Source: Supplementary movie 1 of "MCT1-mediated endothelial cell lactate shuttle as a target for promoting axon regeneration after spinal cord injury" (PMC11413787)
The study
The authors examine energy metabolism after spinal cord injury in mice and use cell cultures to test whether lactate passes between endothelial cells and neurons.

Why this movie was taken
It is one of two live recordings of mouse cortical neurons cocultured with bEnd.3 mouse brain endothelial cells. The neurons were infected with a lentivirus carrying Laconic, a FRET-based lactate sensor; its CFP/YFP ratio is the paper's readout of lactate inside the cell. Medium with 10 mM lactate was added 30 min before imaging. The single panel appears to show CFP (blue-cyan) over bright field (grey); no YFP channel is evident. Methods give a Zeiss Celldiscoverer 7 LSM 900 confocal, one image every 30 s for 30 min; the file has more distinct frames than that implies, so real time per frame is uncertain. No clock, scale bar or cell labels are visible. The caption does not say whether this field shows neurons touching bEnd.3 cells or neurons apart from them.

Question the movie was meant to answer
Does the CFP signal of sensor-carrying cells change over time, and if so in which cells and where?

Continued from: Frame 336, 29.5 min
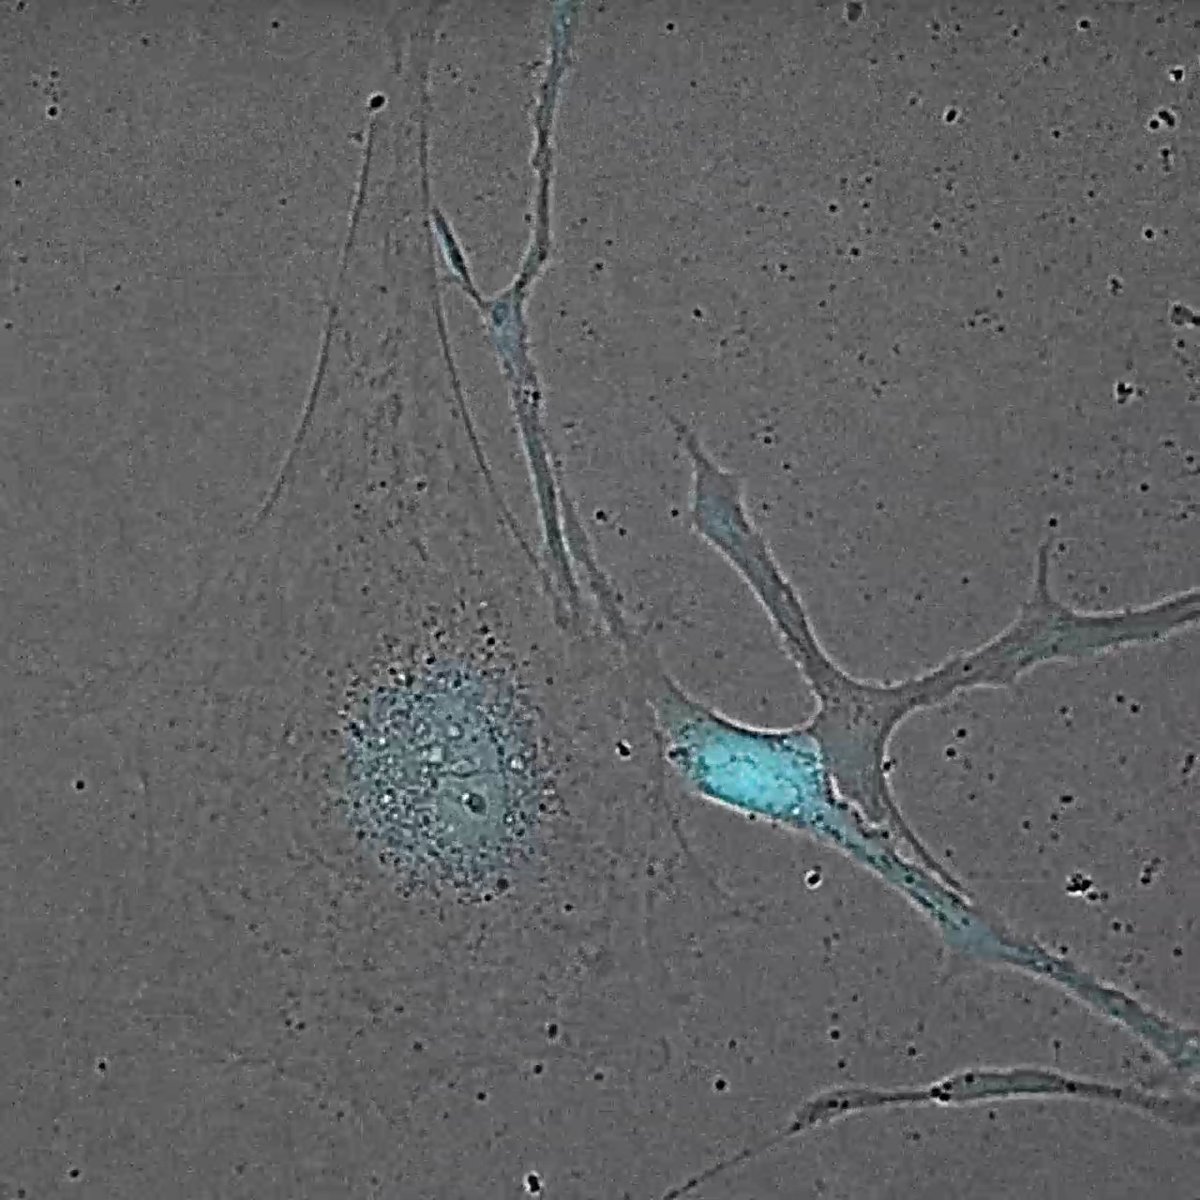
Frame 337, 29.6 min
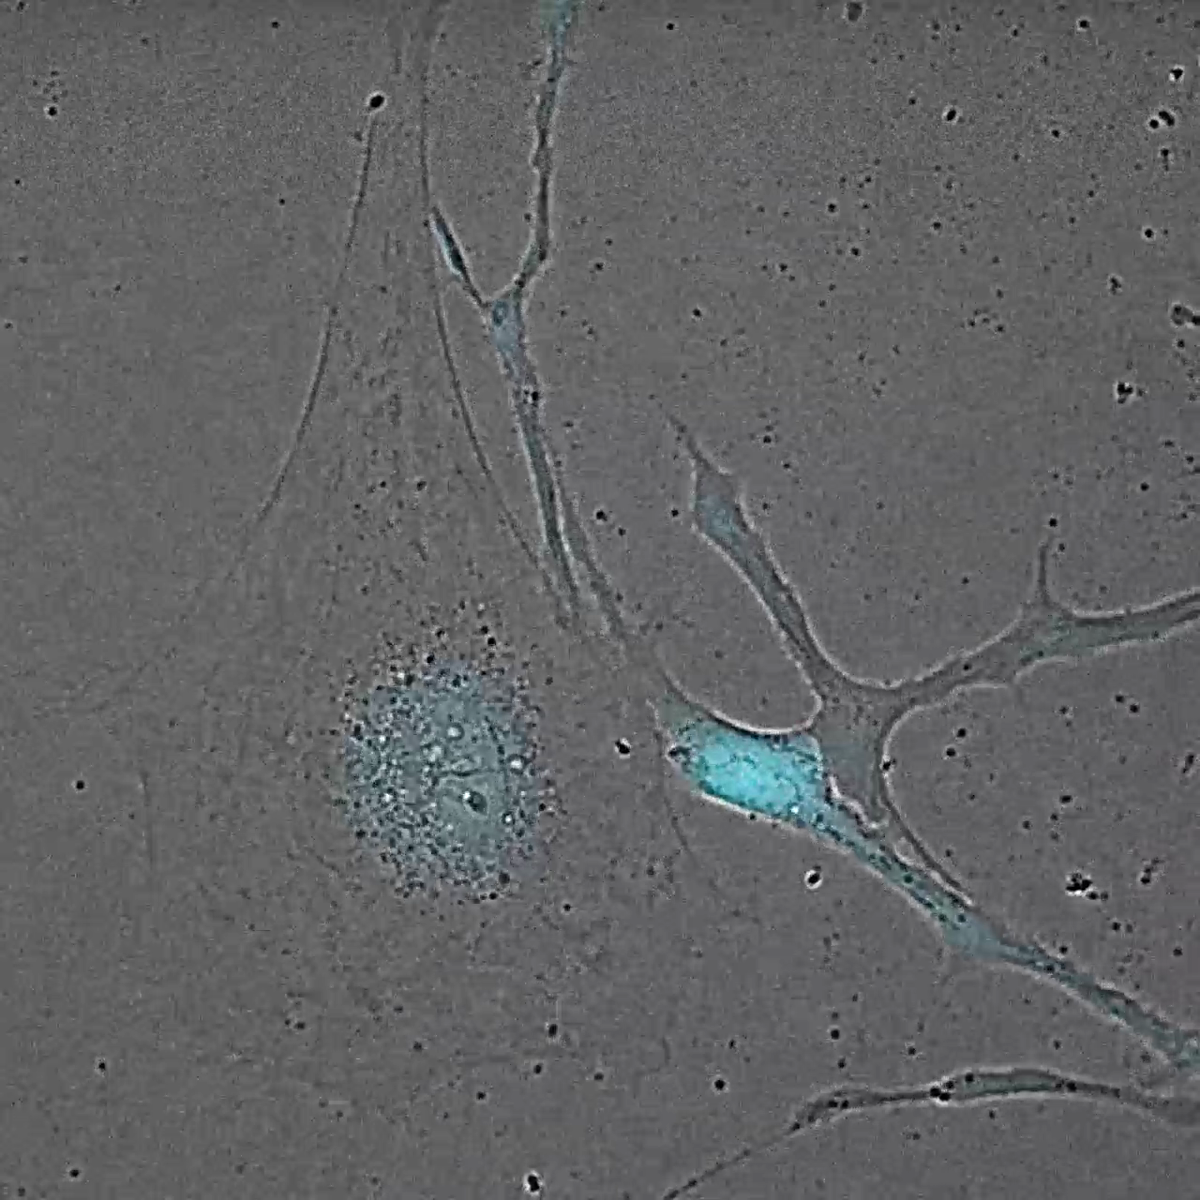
The cells keep their shapes and contacts over about half a minute, while their fine granules rearrange. In the flat cell, one pale vesicle beside the nucleus fades and a row of dark granules along the nuclear flank becomes more continuous. The nucleolus, two other pale vesicles and the largest outer granules stay put. In the CFP-bright cell, granules in the shoulder blur into short streaks. This is a fresh exposure, and the flat cell's granules change about as much as in earlier half-minutes, so vesicles or mitochondria are probably still moving in it. Refreshed image detail adds to some of it, because the cell-free background changes texture too. The same refresh may explain why a thin straight line, possibly an actin bundle, is clearer in the flat cell's margin.

CFP makes no visible step in the soma, process or veil, and the flat cell's haze is unchanged. The frames give no new evidence of lactate entry or transfer, and CFP alone still cannot separate a changing pool from a changing cell depth.

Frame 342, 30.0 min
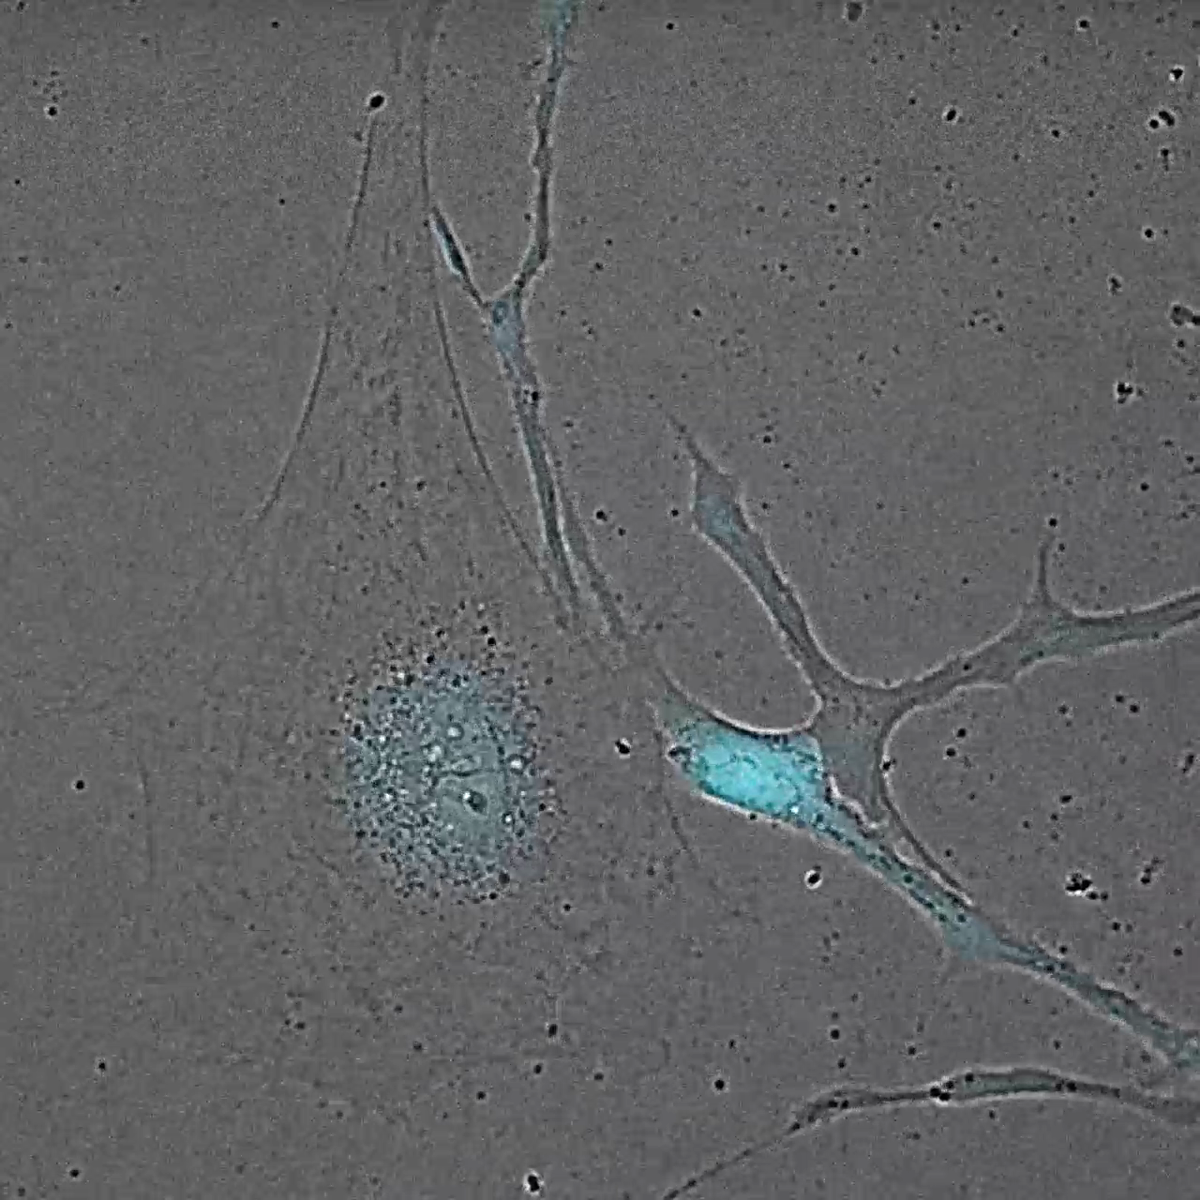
The cells end the recording in one repeated exposure, so nothing can change over these last tenths of a minute. The CFP-bright cell finishes with its faintly labelled veil toward the flat cell, its shoulder against the branched cell and its process still extended: it has spread at two edges without moving its body. The slightly smoother soma is image processing.

In the flat cell, the dark line beside the nucleolus persists across separate exposures, so it may be a fold in the nuclear envelope rather than the row of granules I described at 29.6 min; bright field cannot settle this.

CFP in the soma finishes about 77% above its starting level, after a slow climb that shows no sign of levelling. A still-rising lactate pool, a deepening soma or bleaching of the sensor's acceptor could each contribute, and no signal has been seen passing between cells.

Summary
Known from other work, lactate enters cells with a proton through monocarboxylate transporters, driven down its gradient (PMC4158791), and lactate dehydrogenase converts it to pyruvate for mitochondria. Laconic reports the cytosolic pool that remains between these steps.

One compact cell, possibly a neuron, carries most of the sensor. CFP in its soma climbs through most of the recording: about 23% above its start by 7.8 min, 50% by 18.6 min, 67% by 26.4 min and 77% at the end, with a pause between about 12 and 17 min and no final plateau.

The same cell also reshapes. A thin margin toward the flat cell strengthens from about 9.5 min into a veil that holds soluble sensor. The gap beside the branched cell narrows and pinches by about 22.2 min, and a granule-filled lobe occupies the site at about 23.2 min. The soma and tapering process stay anchored. Actin-driven spreading probably explains both. The flat cell does the reverse: threads in its margin facing the bright cell fade by about 19 min, that margin sharpens into concave arcs, and its long far edge bows slowly inward between fixed ends. Its perinuclear granules reshuffle to the end. The file holds 57 distinct exposures, each shown six times, about half a minute apart.

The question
The movie answers this partly. CFP does change: it rises in the compact cell's soma, and still rises at 30.0 min. Its process gains a few units too, a rise too dim to follow step by step. The flat cell's haze and the slender cell's branch point also end brighter, whereas the branched cell's body does not, so this is not one overall gain in display brightness. The abrupt tone change at 26.4 min and the veil's sudden signal at 27.7 min are late colour updates in the video and do not date any biology.

The cause is not answered. Rising lactate fits in direction, but so do soma thickening, contrast settings and acceptor bleaching. Focus is a weaker explanation, because particles on the substrate stay sharp. In the study's other coculture recording, by contrast, focus visibly drifts and CFP fades in most cells. Without YFP, an unloaded control and cell markers, neither lactate entry nor endothelial-to-neuron transfer is shown.

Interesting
1. The soma's CFP gain looks too large for lactate alone. Full binding changed Laconic's ratio by about 19% in solution and about twice that in HEK293 cells (PMC3582500), while displayed CFP rises 77%. I am confident of the rise and moderately confident of the mismatch, since the display may not be linear. Raw CFP and YFP with a volume dye and z-stacks, with and without a transporter blocker such as AR-C155858, would separate lactate, cell depth and acceptor bleaching.

2. One cell spreads while its neighbour draws in. The bright cell builds a veil and presses against the branched cell as the flat cell's edges become taut arcs. It may be a motile glial or endothelial cell that took up the virus, not a neuron. I am confident of the shape changes and unsure of identity and of any link between them. Staining this field for MAP2, GFAP and CD31, and imaging actin with a myosin inhibitor, would test both.

3. Granules repeatedly line a curved boundary around the soma's brightest region. They may be mitochondria or vesicles gathered beside the nucleus. Since Laconic is mostly kept out of nuclei in HEK293 cells (PMC3582500), signal there would come from cytosol over or under it. Confidence is low, because the line comes and goes. Nuclear, mitochondrial and lysosomal dyes with confocal sections would decide, and would show whether whole-soma measurements mix compartments.

